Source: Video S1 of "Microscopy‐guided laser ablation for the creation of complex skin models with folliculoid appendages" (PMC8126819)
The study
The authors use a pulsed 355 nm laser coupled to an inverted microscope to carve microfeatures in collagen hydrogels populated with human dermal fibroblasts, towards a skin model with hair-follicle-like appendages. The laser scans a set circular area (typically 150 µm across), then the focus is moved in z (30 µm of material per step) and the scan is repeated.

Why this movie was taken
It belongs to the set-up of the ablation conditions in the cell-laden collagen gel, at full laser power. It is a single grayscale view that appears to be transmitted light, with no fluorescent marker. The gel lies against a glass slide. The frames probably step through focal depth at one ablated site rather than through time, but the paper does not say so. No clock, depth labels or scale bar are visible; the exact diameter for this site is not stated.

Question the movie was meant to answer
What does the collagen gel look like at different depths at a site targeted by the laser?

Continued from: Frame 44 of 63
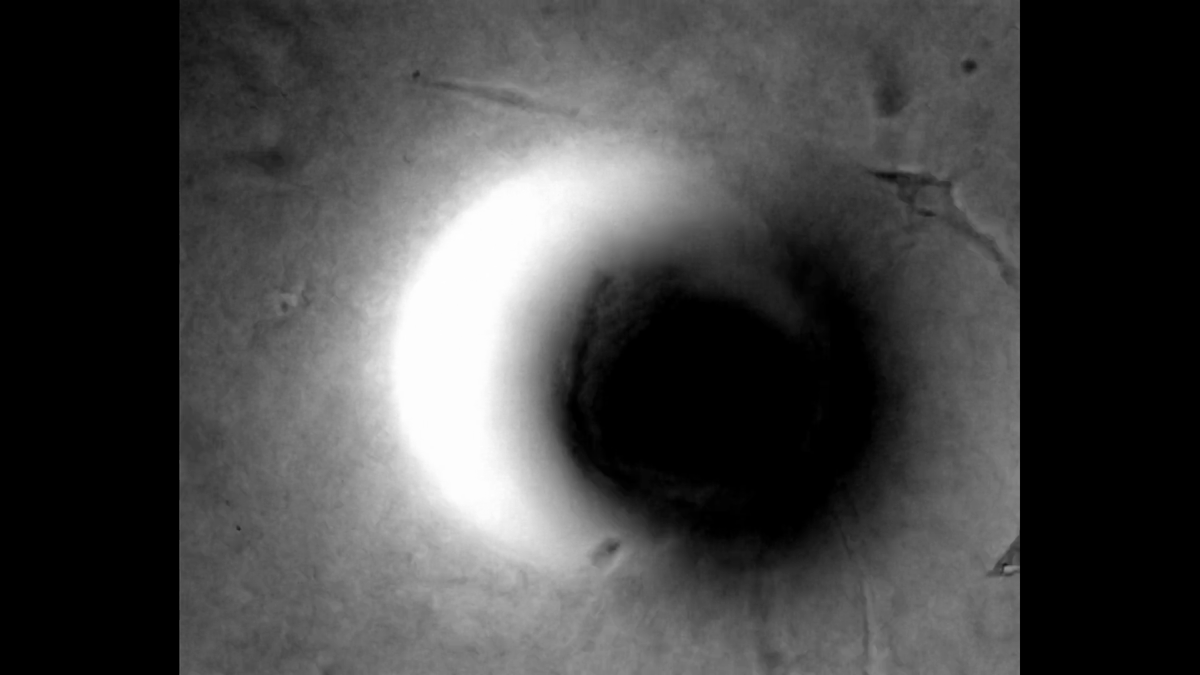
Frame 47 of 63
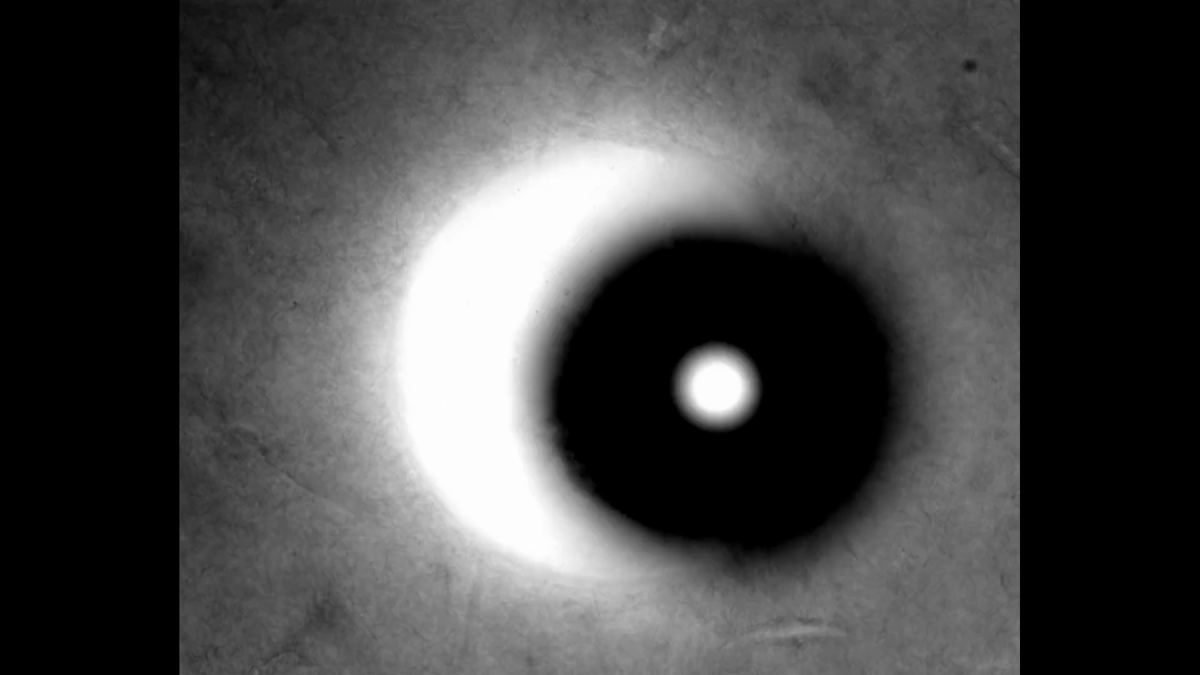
The gel most likely holds a large gas pocket at this site. As fibroblasts at successive levels swap in and out of focus, the core becomes a nearly round, black disc, then shows a faint inner arc and, one step later, a round bright centre. Gas in water acts as a strong diverging lens: its sloping sides throw light out of the objective, while its centre can pass a small image of the illumination. This revises my preference for a plain cavity wall, since a fluid-filled cut should bend light much less. The small irregularities left along the crescent side may be collagen bordering the gas, so a gas-filled cavity remains possible; whether the laser made the gas is not shown.

Around it, the branched fibroblast fades and a granular cell with a process appears briefly at the core's edge. The current layer shows few clear cells, mainly a slender spindle beyond the core, but crisp fibrous collagen, so the surrounding matrix still looks continuous.

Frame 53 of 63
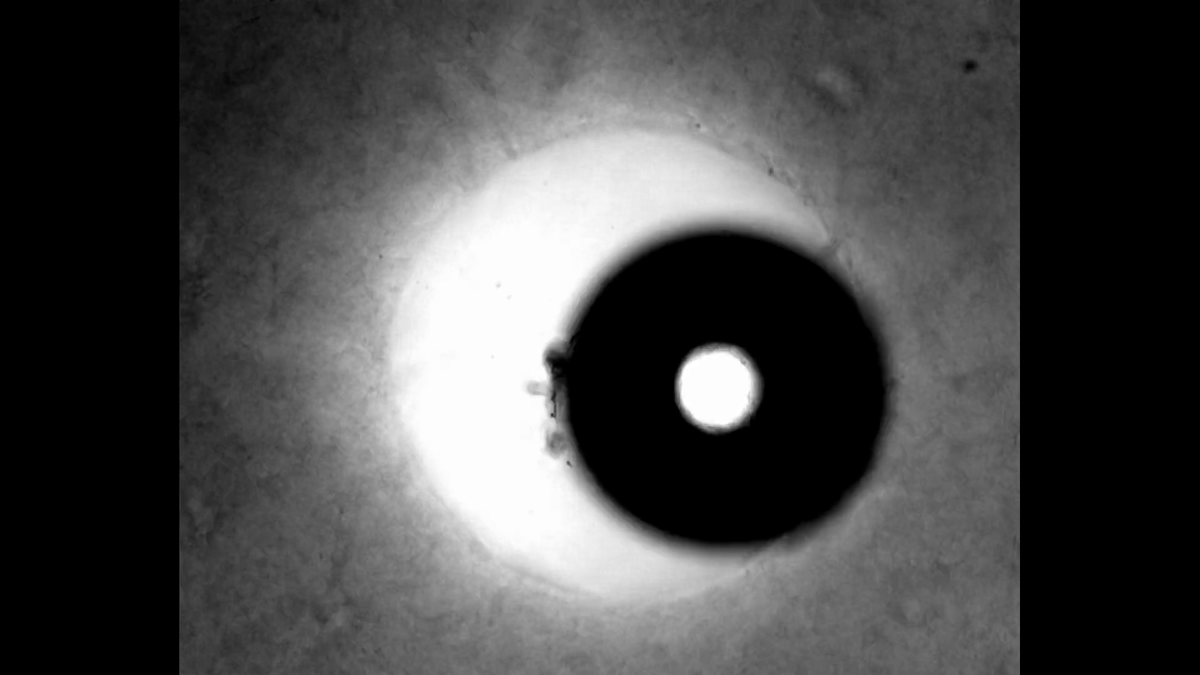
The collagen gel most likely contains a round, cleared well with a gas bubble lodged against one side. As the focus moves on, the crescent broadens into a nearly featureless, rounded area, and a thin, irregular margin resolves along much of it, continuing past the dark core. Collagen texture is distinct outside that margin but not inside, as expected if fluid has replaced the light-scattering fibrils. This corrects my reading of the crescent as mainly light bent by an out-of-focus boundary: it is probably the part of the well not hidden by the bubble.

The bubble's rim and bright centre sharpen, and its smooth outline fits surface tension shaping a gas interface. Irregular fragments come into focus along its well-facing edge, the last ones projecting into the clear space; these may be torn collagen or cell remains caught at the interface.

Outside, the slender spindle fades while other cells briefly sharpen and blur, so refocusing, not fresh cutting, explains the change. The surrounding matrix shows no obvious tearing.

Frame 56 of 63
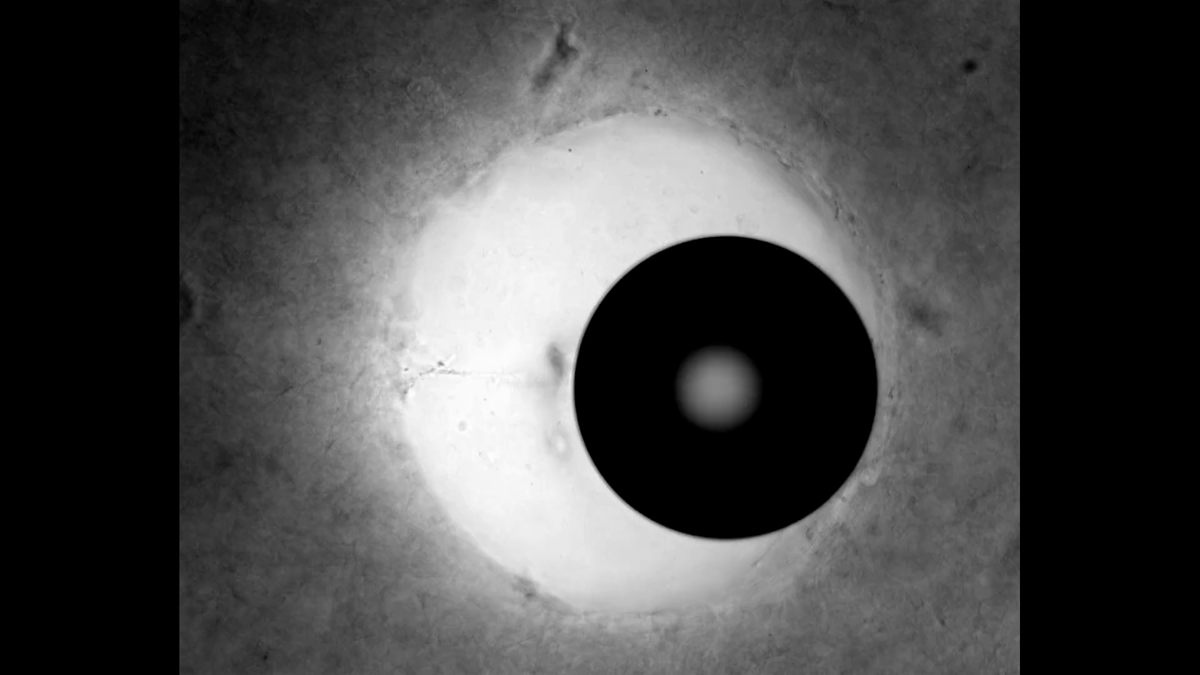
The collagen now shows the well in near cross-section: a cleared hollow with a frayed but continuous wall and a gas bubble resting close to one side. The bubble's rim snaps into a crisp, almost perfect circle in the last step while its bright centre dims, as expected when focus leaves the small image it forms and reaches its widest level. The slightly smaller disc therefore reflects focus, not dissolving gas. The wall can also be followed just beyond the bubble, so the gas sits inside the well and does not fill it.

A thin, beaded strand crosses the clear space. Its end near the bubble sharpens first, its wall end later, so it probably runs obliquely as a leftover collagen bundle or cell process. This revises my view of the fragments as caught only at the gas interface; the strand may tether them.

Outside, an elongated cell sharpens close to the wall, consistent with confined damage, though its viability is unknown.

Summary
Dermal fibroblasts spread by gripping collagen fibrils, and the fibril network carries the load. In frames 1–11, mostly still but with abrupt focal steps, spindle-shaped and two rounded cells lie at different levels around the site. The crescent and dark region already visible in frame 1 are probably out-of-focus light from an existing hollow and trapped gas.

Frames 12–23 probably show laser cutting in real time at one focal plane: tiny bubbles appear in sequence along the crescent and dissolve, leaving a smoother interior with a new lower edge. The surrounding matrix shifts outward by less than 1% of the crescent's height and, on the outer side, stays there through frame 33, so some tension was probably released.

From frame 34 focus sweeps back through the opening planes and beyond, and successive cell layers exchange sharpness. At the opening plane (frame 35) the crescent is brighter than before cutting, by more than the nearby gel is. Spread cells persist at several depths, the dark core resolves into a gas bubble (frames 44–47), and a cleared well with a frayed wall comes into focus (frames 53–56). Frames 56–63 hold one plane while the bubble shrinks slightly. No clock gives durations.

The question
The movie answers this partly. At the opening levels (frames 1–11) the gel is fibrous and populated, with matrix or a cell process still visible across part of the site. At intermediate levels (39–47) fibroblasts remain around it, but refraction obscures its interior. At the level reached in frames 53–56, a rounded, largely cleared well has a sharp but frayed collagen margin, continuous surrounding matrix and a gas bubble about 0.6 of the well's width. In the same study's Video S4 a round site also appears as a bright, texture-free disc with a thin margin, which supports reading the bright area as cleared gel.

The movie is not a pure depth series, because frames 12–23 probably include ablation. Without depth labels or a scale bar, the well's depth, absolute width, taper and direction relative to the glass cannot be measured.

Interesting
1. A beaded strand enters the cleared well from its wall (frame 56), and another thread crosses the bright area in frame 46. They may be spared collagen bundles or cell remnants. I am confident they are there, but not of their identity. Second-harmonic imaging with actin and membrane stains would distinguish these, and could show whether such strands guide cells added later.

2. The matrix recoils outward as bubbles form (frames 13–17) and does not return on the crescent's outer side once they vanish. The shift is small but coherent and absent before cutting, so I am fairly sure of it; released tension is the likelier cause, with optical distortion the main alternative. Embedded beads, repeated with myosin blocked, would show whether fibroblast pulling set that tension, and live/dead staining whether the neighbours survive.

3. Tiny bubbles vanish within frames while the large one remains, losing only about 0.7% of its diameter in frames 56–63. The edge beside the wall stays put while the opposite edge retreats, so the wall probably pins it. Its origin is not shown, but in Video S2 many small bubbles form and gather into large ones that last to the end, so merged laser gas is plausible. In femtosecond-cut collagen microfibres, larger bubbles also stayed trapped longer (PMC9224315). Such gas could block cell seeding. Imaging the site in degassed and ordinary medium would test this.

